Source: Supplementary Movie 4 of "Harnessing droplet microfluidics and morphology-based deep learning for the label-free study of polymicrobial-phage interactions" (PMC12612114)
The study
The authors trap bacteria in tiny water-in-oil droplets, image them in brightfield without labels, and use deep learning to identify and count two species by cell shape, with or without a bacteriophage.

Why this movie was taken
It shows one droplet holding a co-culture of Pseudomonas aeruginosa PA14 ΔflgK (rods, a low-motility mutant) and Staphylococcus aureus MSSA476 (cocci), mixed with P278, a P. aeruginosa phage, at a multiplicity of infection of 2.5, in LB at 37 °C. Left: brightfield image of the droplet in a circular trap (about 60 µm across, 6 µm deep), with time and counts printed. Green dots mark detected P. aeruginosa, red dots S. aureus; the dots are software detections, not fluorescence, and counts combine a whole Z-stack. Cells can be missed near the droplet edge or within clumps. Right: counts against time (black total, green Pseudomonas, red Staphylococcus). The printed clock runs from 0 to about 959 min over 351 frames. No scale bar.

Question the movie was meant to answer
How do the numbers of each species change over time when they share a droplet with this phage?

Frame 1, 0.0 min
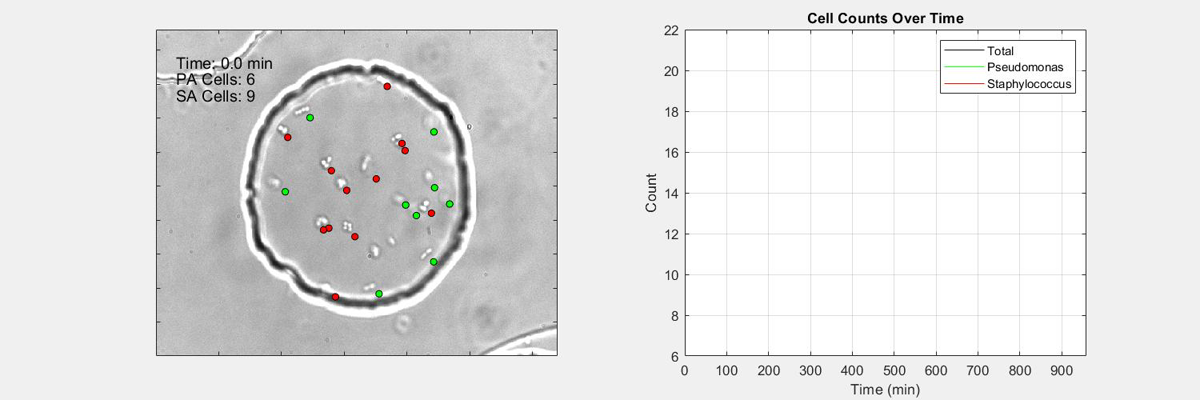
Two species that interact in many infections share one sealed pool of LB at 37 °C: rod-shaped *Pseudomonas aeruginosa* and round *Staphylococcus aureus*. Each grows by elongating or swelling and then dividing, and they draw on the same finite nutrients and oxygen. In other co-cultures *P. aeruginosa* often wins, releasing quinolones, pyocyanin and staphylolytic enzymes that poison or lyse *S. aureus*. The ΔflgK rods lack the hook-filament junction protein and so cannot build a working flagellum, which keeps them from swimming.

Phage P278, too small to see here, adds a predator of only one partner. A lytic phage adsorbs to its host, replicates inside and bursts the cell, freeing progeny that cannot escape the droplet. At 2.5 phages per bacterium, about 92% of rods would be hit if every phage adsorbed. The experiment asks whether this suppresses *P. aeruginosa*, and whether *S. aureus* then gains room to grow.

At time zero the population is sparse, with 6 *P. aeruginosa* and 9 *S. aureus* counted. Short rods lie singly, and cocci sit in pairs or small clusters, as expected when daughters stay attached after division. More detections are marked than counted, so small count changes deserve caution. No lysis can be judged yet.

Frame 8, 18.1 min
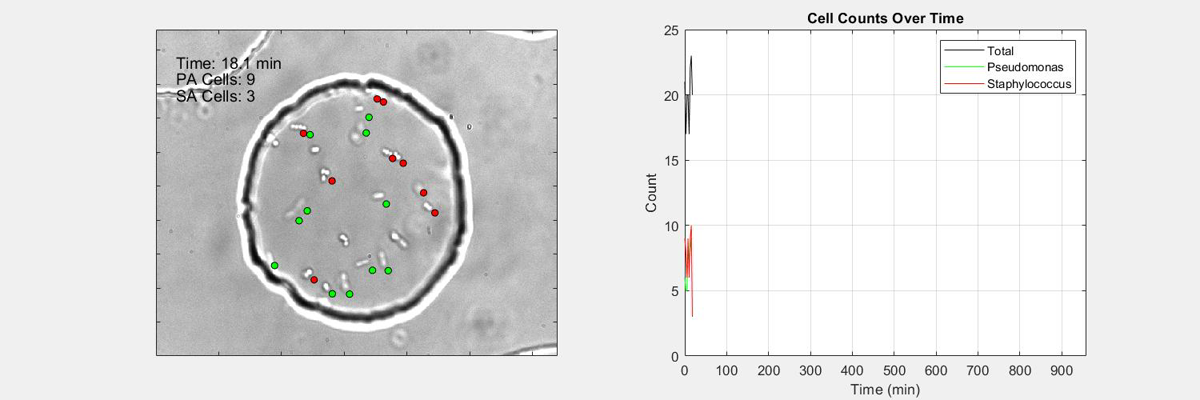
Both species are still in an early, low-density phase, and 18 minutes is about one division time or less for either in rich medium. The *P. aeruginosa* count edges from 5 or 6 up to 9, but most of that rise comes in a single 2.6-minute step, while the number of bodies marked as rods only fluctuates between about 7 and 11. Rods drifting into better view explain this more readily than division. The rods remain intact and no burst is visible, so any phage that has adsorbed is probably still in its latent period, replicating inside the host. A burst falling between images could also be missed.

The fall in *S. aureus* from 10 to 3 within 2.6 minutes is not a die-off. Coccal clusters remain visible, nine bodies are still marked as *S. aureus*, and the plotted total drops far less, so the printed species count simply left cells out.

Single rods change place between frames, as Brownian motion allows without swimming. Several coccal clusters hold position longer, consistent with larger bodies diffusing slowly. One square foursome persists through most of the interval, the arrangement expected when *S. aureus* divides in perpendicular planes and daughters stay attached.

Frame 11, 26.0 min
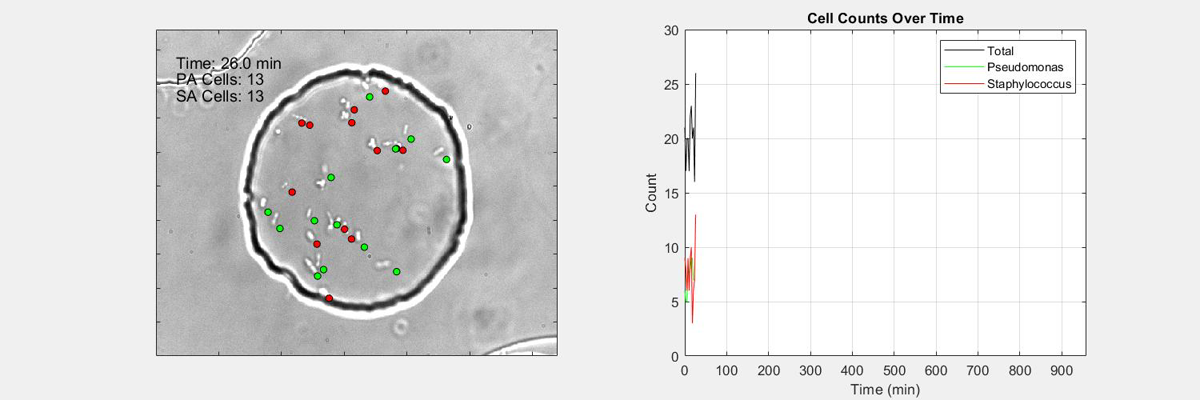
Neither species is clearly growing yet; the jump in counts over these eight minutes is too fast to be births. *P. aeruginosa* goes from 7 to 13 and *S. aureus* from 7 to 13 within the last 2.6 minutes, whereas even fast-growing cells in LB need roughly 20 minutes or more to double. The plotted total rises from about 16 to 26 in the same step, back from a momentary low, so cells that had been out of focus or overlooked were found again. It had exceeded the two species counts combined and now matches their sum. The rebound of *S. aureus* from 3 supports the earlier reading that its cells were missed, not killed.

One long, jointed rod at 23.4 min looks like a *P. aeruginosa* cell nearing division, or two daughters still end to end. Coccal clusters persist while rods shift and blur in and out of focus.

Distinct rods remain and no burst is visible. Infected cells may still be in the phage's latent period, but these frames cannot show whether infection has begun.

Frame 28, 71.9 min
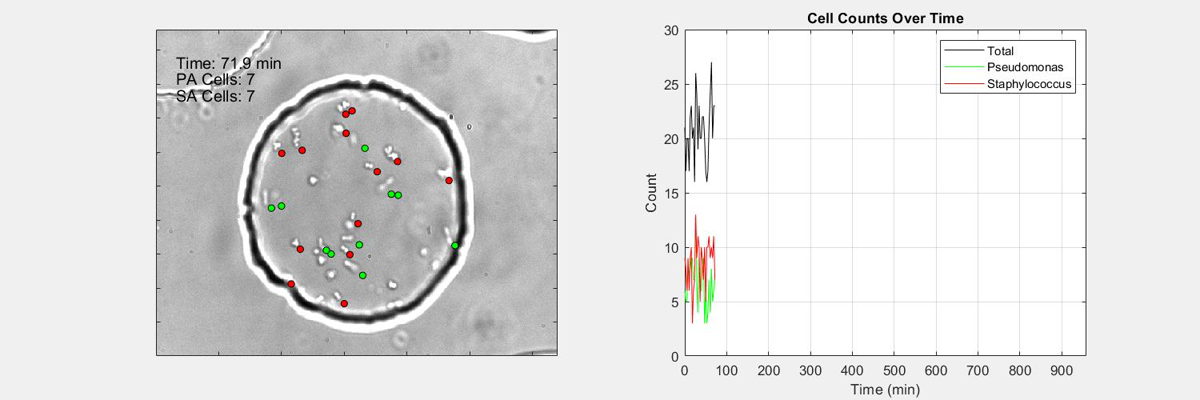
Neither species shows clear net growth over these 46 minutes. *S. aureus* stays mostly near 9 to 11, *P. aeruginosa* ends at 7, and the total keeps fluctuating around 20. For the cocci this is not surprising: in the study's phage-free co-culture droplet *S. aureus* doubles only about every 90 minutes, and here new daughters stay attached in compact clusters that are easily undercounted. The rods are the anomaly. In that same phage-free droplet *P. aeruginosa* rose from about 4 to 12 cells in the first 70 minutes, so loading into a droplet does not by itself impose such a long lag. A brake that acts on the rods here fits early phage infection, although the two droplets began at different densities.

*P. aeruginosa* falls to 3 or 4 around 47 to 55 min, a plausible time for a first phage burst, but it returns to 8 by 64 min. Division cannot double the rods in under nine minutes, and several bodies are blurred at the dip, so rods were probably missed out of focus. Distinct rods persist at 72 min, with no rupture visible, and no lasting loss yet shows killing. Rods and coccal clusters keep mixing as they drift, with no sign that either species excludes the other.

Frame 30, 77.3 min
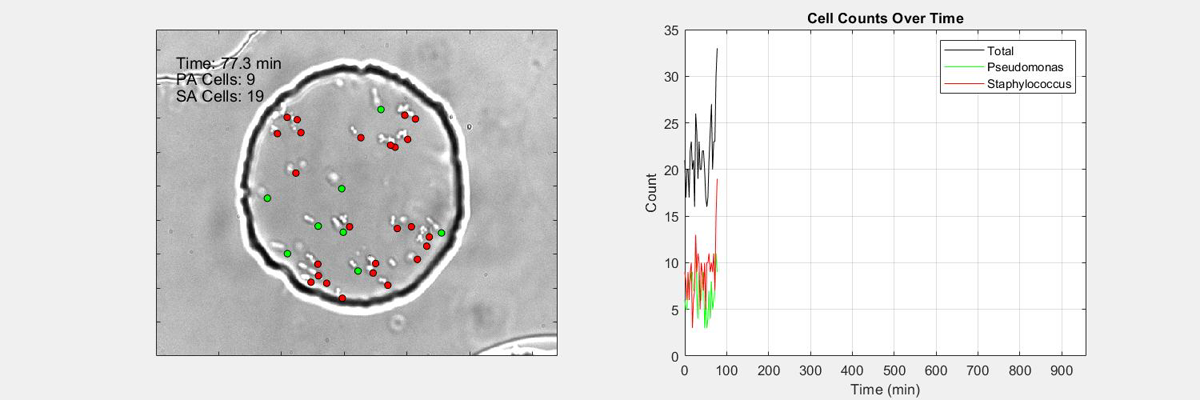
*S. aureus* has probably begun to multiply, although not as abruptly as its count suggests. The count rises from 7 to 15 to 19 in 5.4 minutes, too fast for division alone. The plotted total climbs less steeply, from 23 to 33, so some of the gain comes from assigning bodies that were already detected. Still, both values exceed every earlier peak, and more small coccal groups are visible around the droplet. The likely explanation is that cocci divided over the preceding tens of minutes and their attached daughters are only now being resolved. If so, the flat count at 72 min hid some growth. Two high readings in a row are suggestive, not yet a trend.

*P. aeruginosa* goes from 7 to 11 and back to 9, within its earlier range, so it shows neither clear growth nor collapse. Intact rods remain and no burst is visible. Phage could be holding the rods back while sparing the cocci, but slower growth or missed rods would look the same.

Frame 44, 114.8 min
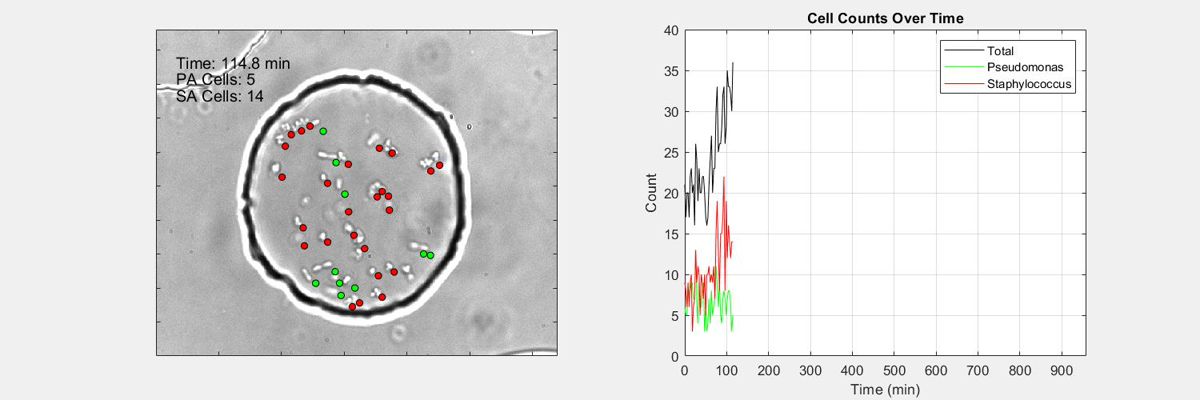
The droplet's population is now growing, and the growth is in *S. aureus*. The plotted total keeps climbing through its flicker: recent lows are 25 to 30, against 16 to 17 in the first hour, and it ends at 36. The printed *S. aureus* count swings between 8 and 22, far too fast for births and deaths, but mostly reads 12 to 19, above its earlier 9 to 11. Bodies marked as cocci rise more steadily, from about 10 to 12 in the first hour to about 26 now. Small coccal groups are spread through the droplet, as expected if daughters stay attached after division. This supports the tentative growth call at 77 min.

The *P. aeruginosa* count slips from 9 to 5, which might suggest phage killing, yet about ten rods are still marked in the final image, as many as at the start, so no decline is established. The printed counts sum to only 19 of 36, and nearly all of the shortfall lies in bodies marked as cocci, rods contributing the rest. Several long or end-to-end rods around 91 to 101 min suggest that some are still elongating or dividing. No burst is visible. Rods that hold a constant number while their neighbours multiply are what a rod-specific brake such as the phage would produce.

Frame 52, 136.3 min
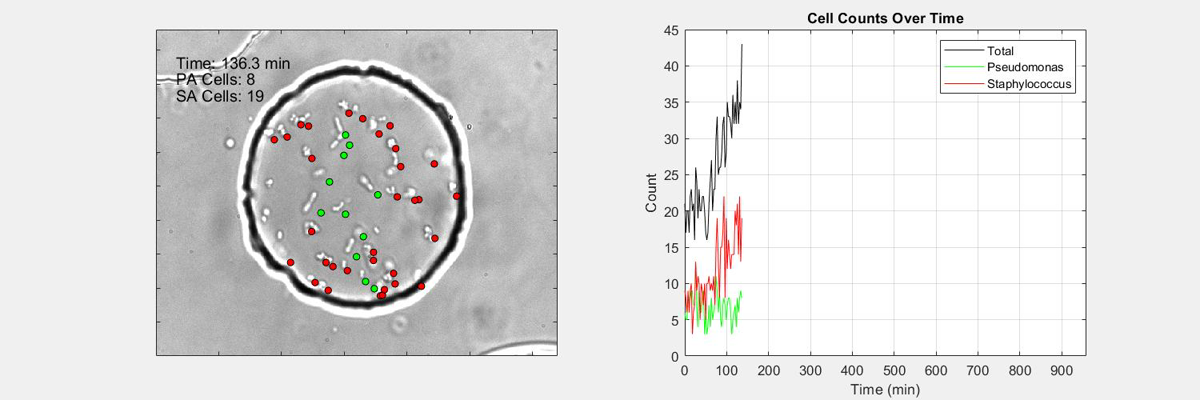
*S. aureus* is still growing, while *P. aeruginosa* persists without clear gain or loss. The coccal count swings between 13 and 22, but its lows now sit near 13, against single digits in the first hour. The plotted total seldom drops below 32. Its jump to 43 is one reading, made up of about 11 bodies marked as rods and 31 as cocci, so the printed count of 19 leaves out many cocci. On those marks *S. aureus* has more than doubled in over two hours. That is slow for LB at 37 °C but is near this strain's pace in the study's phage-free co-culture droplet, where it doubles about every 90 minutes.

*P. aeruginosa* goes from 5 to 4 to 9 to 8, within its earlier range, so the drop to 5 at 115 min was not a lasting decline. Intact, long rods remain and no burst is visible. In the phage-free droplet the rods had multiplied about eightfold by this time, so their failure to multiply here is striking. About 15 phages in roughly 17 picolitres is nearly 10⁹ per ml, dense enough for many phages to adsorb within minutes. Rods surviving this long therefore suggests poor adsorption, partial resistance, a long latent period, or divisions offsetting losses; the counts cannot separate these. In the study's droplet of rods alone with P278, at 0.6 phages per rod, most rods were likewise still present at two hours, so slow killing seems usual for this phage in droplets.

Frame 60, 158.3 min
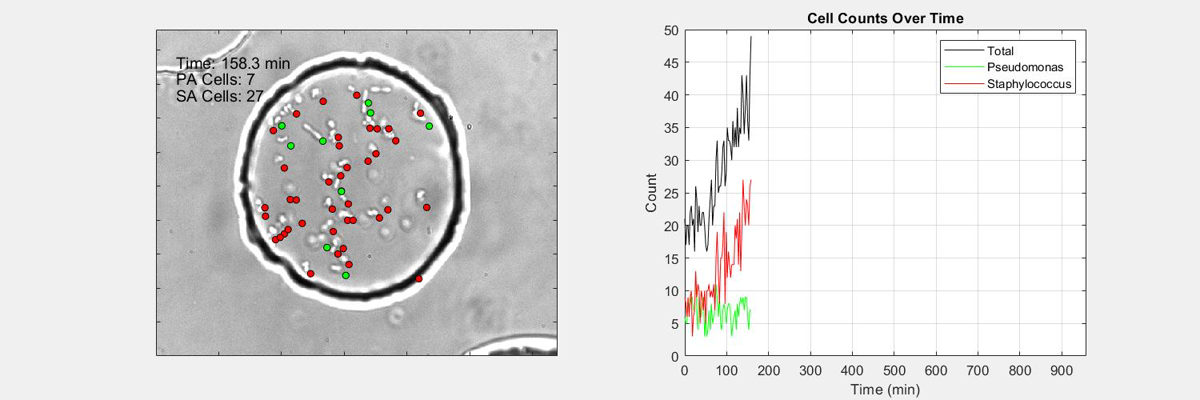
*S. aureus* keeps multiplying while *P. aeruginosa* stalls, so the community is shifting toward cocci. The coccal count swings between about 19 and 27, with lows close to the previous interval's highs; pairs and small clusters of attached daughters fill more of the droplet. The total reaches a new peak near 49, of which about 38 bodies are marked as cocci and only 9 as rods, so the added cells are cocci.

*P. aeruginosa* holds at 9, dips to about 4, then recovers to 7, within its old flicker. Growing cocci show that the shared medium still supports division, so exhausted nutrients are unlikely to be holding the rods back. A prolonged lag is also unlikely, since rods in the study's phage-free co-culture droplet had reached roughly 40 cells by this time. Phage is therefore the most plausible rod-specific brake. Some of the long rods could be infected cells that elongate without dividing, or simply cells near division. No burst is visible. The cocci show no sign of being poisoned; in other cultures many *P. aeruginosa* toxins depend on quorum sensing, which so few rods may activate only weakly. Few rods may not be the whole reason, because in the phage-free droplet the cocci kept multiplying among several times more rods.

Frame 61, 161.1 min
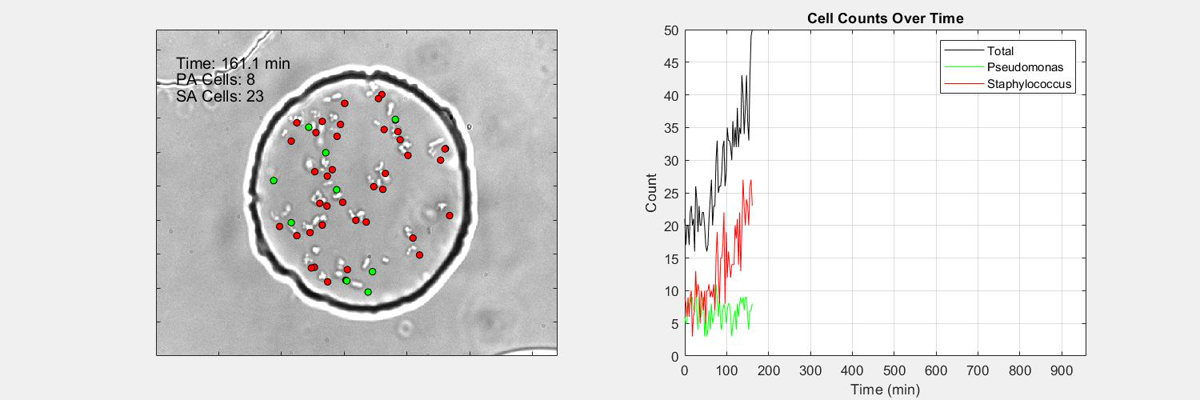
Neither species changes measurably in these 2.8 minutes, which are only a small fraction of a bacterial division cycle. *S. aureus* slips from 27 to 23 and *P. aeruginosa* goes from 7 to 8, both within their usual flicker, so neither reading means deaths or births. The total nevertheless stays near 50, with about 37 bodies marked as cocci and 9 as rods in both images. This second high reading makes the 49 at 158 min less likely to be a stray peak and shows that *S. aureus* supplies the growth; the printed counts leave out many of its cells.

Cocci still sit in tight multi-cell groups, consistent with daughters staying attached and being hard to separate. Intact rods remain, including an end-to-end pair near the droplet's margin that could be a recent or unfinished division. If so, at least some rods can still divide despite the phage. Individual rods have moved too far to follow, so a lost cell could go unnoticed, but no burst is visible.

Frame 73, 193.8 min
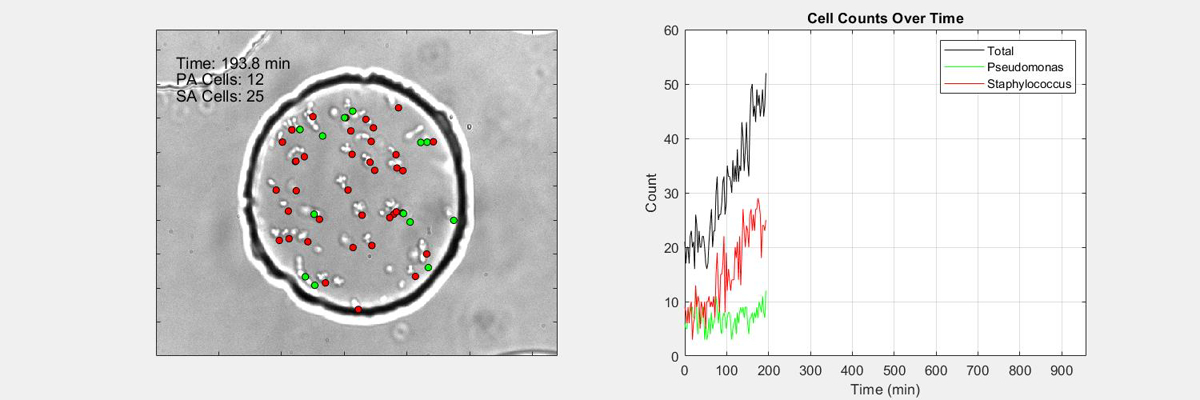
The community is holding its larger size, with no clear gain in either species. The total now swings mostly between 43 and 50 before ending at 52, whereas it fell to 33 shortly before the last rise. The high readings at 158 and 161 min therefore reflected real growth. *S. aureus* peaks at 29 and ends at 25, with little net gain, and bodies marked as cocci stay at 34 to 37. Its dip to 18 is not a die-off, because the total stays near 46 and coccal groups persist.

*P. aeruginosa* runs from 8 to 10, back to 8, then to 12. The last rise is too quick for division alone, and bodies marked as rods swing between 6 and 13 around the same 9 as before, so the higher readings probably reflect detection more than births. Closely spaced rods suggest that some are dividing, yet the group as a whole barely grows. In the study's phage-free co-culture droplet the rods passed 50 cells by 193 min, so the contrast is large. Divisions may be offset by losses to phage, or many rods may be infected and unable to divide. No burst is visible.

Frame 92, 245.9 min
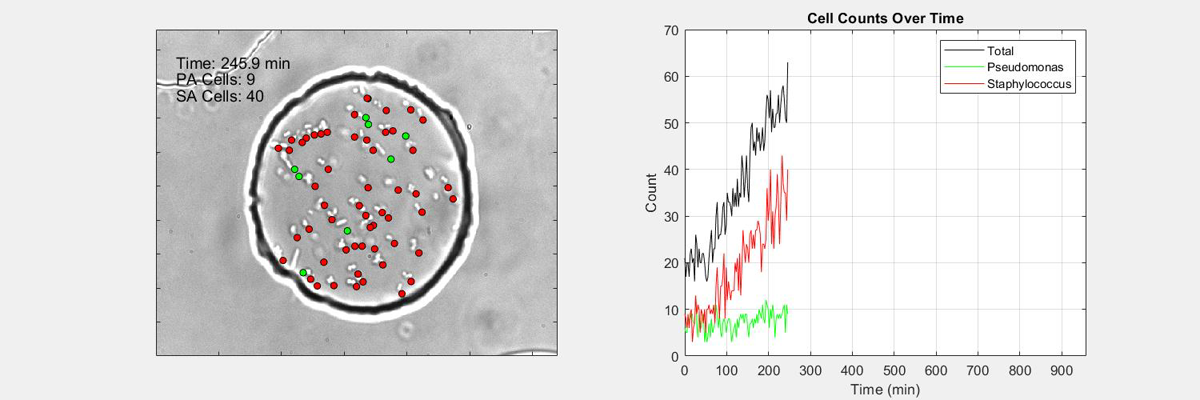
*S. aureus* is pulling ahead while *P. aeruginosa* fails to expand. The coccal count still flickers between about 23 and 43, but most readings are now above 30, and pairs and compact groups of attached daughters fill the droplet. The total's lows rise from about 44 to 48–50 and it ends at 63, so division, not just better classification, is adding cells. From about 10 cocci near 72 min to 35–40 now is roughly two doublings in nearly three hours, close to the 90-minute doubling of this strain in the study's phage-free co-culture droplet. The cocci are therefore growing at about their usual pace, not faster for having fewer rods beside them.

*P. aeruginosa* ranges between 4 and 12 and ends at 9, and bodies marked as rods still average about 9. Its near-constant number beside dividing cocci fits a rod-specific brake, plausibly phage losses balancing divisions or infected rods failing to divide; in the phage-free droplet the rods doubled about every 50 minutes. Long, intact rods persist and no burst is visible. The cocci's continued growth shows no strong poisoning by their neighbours.

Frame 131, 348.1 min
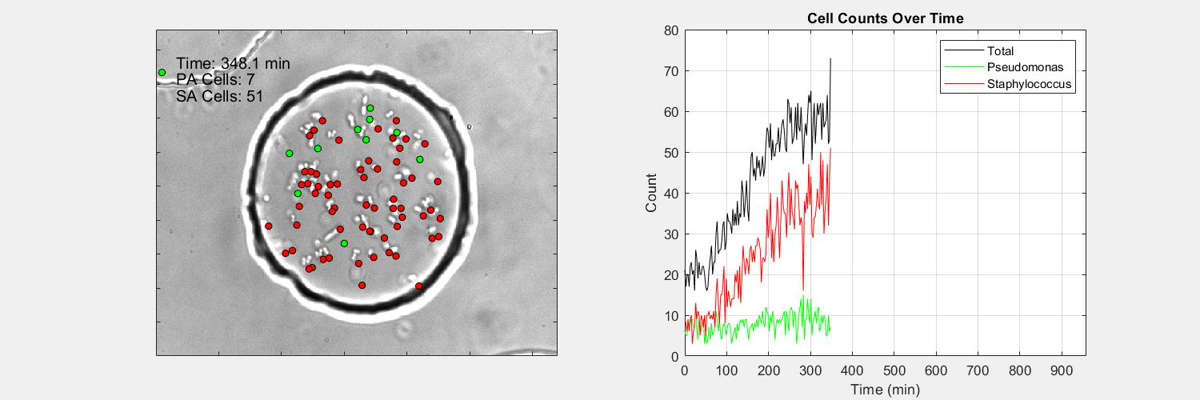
The community's expansion has slowed, and toward the end *P. aeruginosa* begins to decline. The total mostly swings between about 50 and 62, and the closing 73 is a single spike. *S. aureus* flickers from about 29 to 50 and ends at 51, with the upper readings creeping up, so some cocci are probably still dividing. Its brief fall to 16 near 283 min is not a die-off, because the total stays near 47 and the count quickly rebounds.

Sixty cells in roughly 17 picolitres is about 3.5 × 10⁹ per ml, near saturation for LB, so nutrients or oxygen may be running short even though open space remains. Tight coccal groups could also hide daughters from the count.

The *P. aeruginosa* peak of 15 comes in the same image as the *S. aureus* low of 16, and the count is 4 one frame later, so it is an error of classification or detection, not a burst of births. Rods hold near 9 to 10 until about 320 min, then read mostly 5 to 10, and by the last quarter hour about 6 to 8. Several unmistakable rods, some about 5 µm long, persist, and no burst is visible. This loss in the host alone, while the cocci hold, is where phage lysis would be expected to appear, but starvation cannot be excluded.

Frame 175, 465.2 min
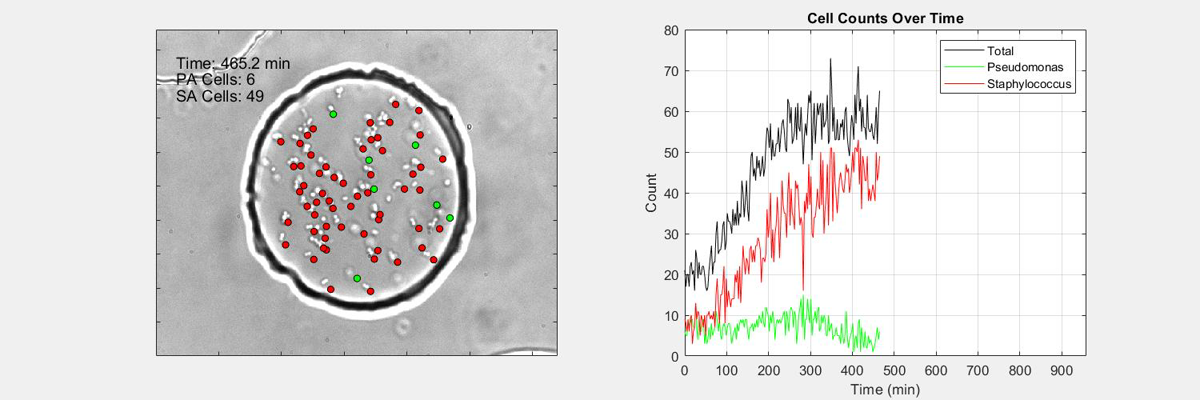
*P. aeruginosa* continues its first sustained decline and recognisable rods disappear, while *S. aureus* holds a high plateau. The rod count drifts from about 7 to mostly 2–6, with lows of 1 after 400 min, and its closing 6 is within the flicker. The last unmistakable long rods are seen at 372 to 375 min; after that the bodies marked as rods are mostly short, paired and about the size of coccal pairs, so the true loss is probably greater than the count shows.

Progressive phage lysis fits a loss confined to the host. In the study's droplet of rods alone with P278, the rods also rose, held for hours and then disappeared gradually, from about 45 cells to about 5 by 440 min, so a late and unsynchronised decline is what this phage does in droplets. No rupture is visible here, although images 2.7 minutes apart could miss one, and starved rods can shorten and be misread as cocci.

*S. aureus* mostly reads 38–53, with higher lows than before, while the total stays near 50–65. Growth has therefore nearly stopped, probably through resource limitation; some of the coccal gain may be reclassification.

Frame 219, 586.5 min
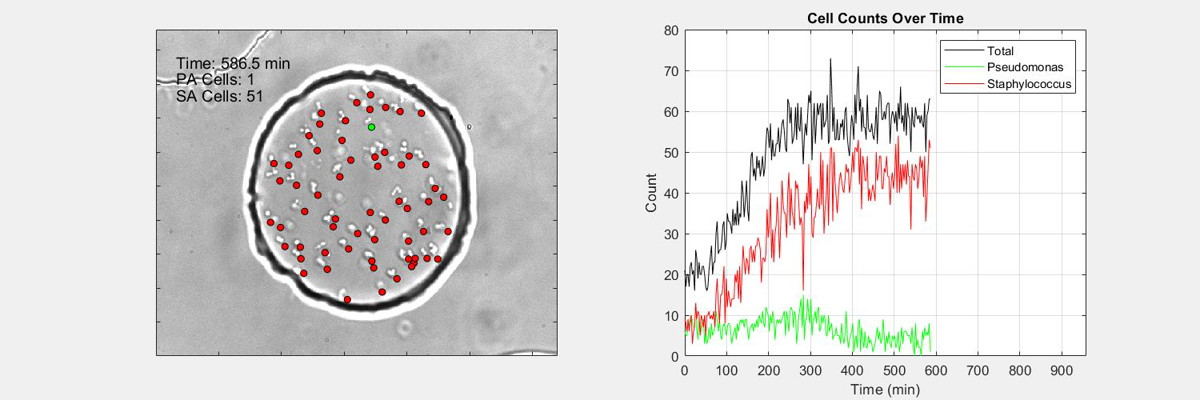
The droplet has settled into a stationary state, with *S. aureus* dominant and no unmistakable *P. aeruginosa* rods left. The total stays near 50–65 with no upward trend over two hours. *S. aureus* mostly reads 40–50; its brief falls to just above 30 rebound within minutes, too fast for death and regrowth. Spent nutrients or oxygen probably explain the plateau, and intact coccal pairs and small groups still drift through open space.

*P. aeruginosa* flickers between 0 and 9, mostly 2 to 6, so the decline after 300 min has levelled off in the count. The bodies behind these readings are roughly 2 µm long, against about 3.5 µm for the rods at the start, and most look like coccal pairs, so much of this residue is probably misclassified *S. aureus*. A few short, starved rods could still be hidden among them. In other work most phages pause inside deeply dormant hosts instead of lysing them [PMC10761892], which could let some cells remain. No burst is visible, so phage killing remains an inference.

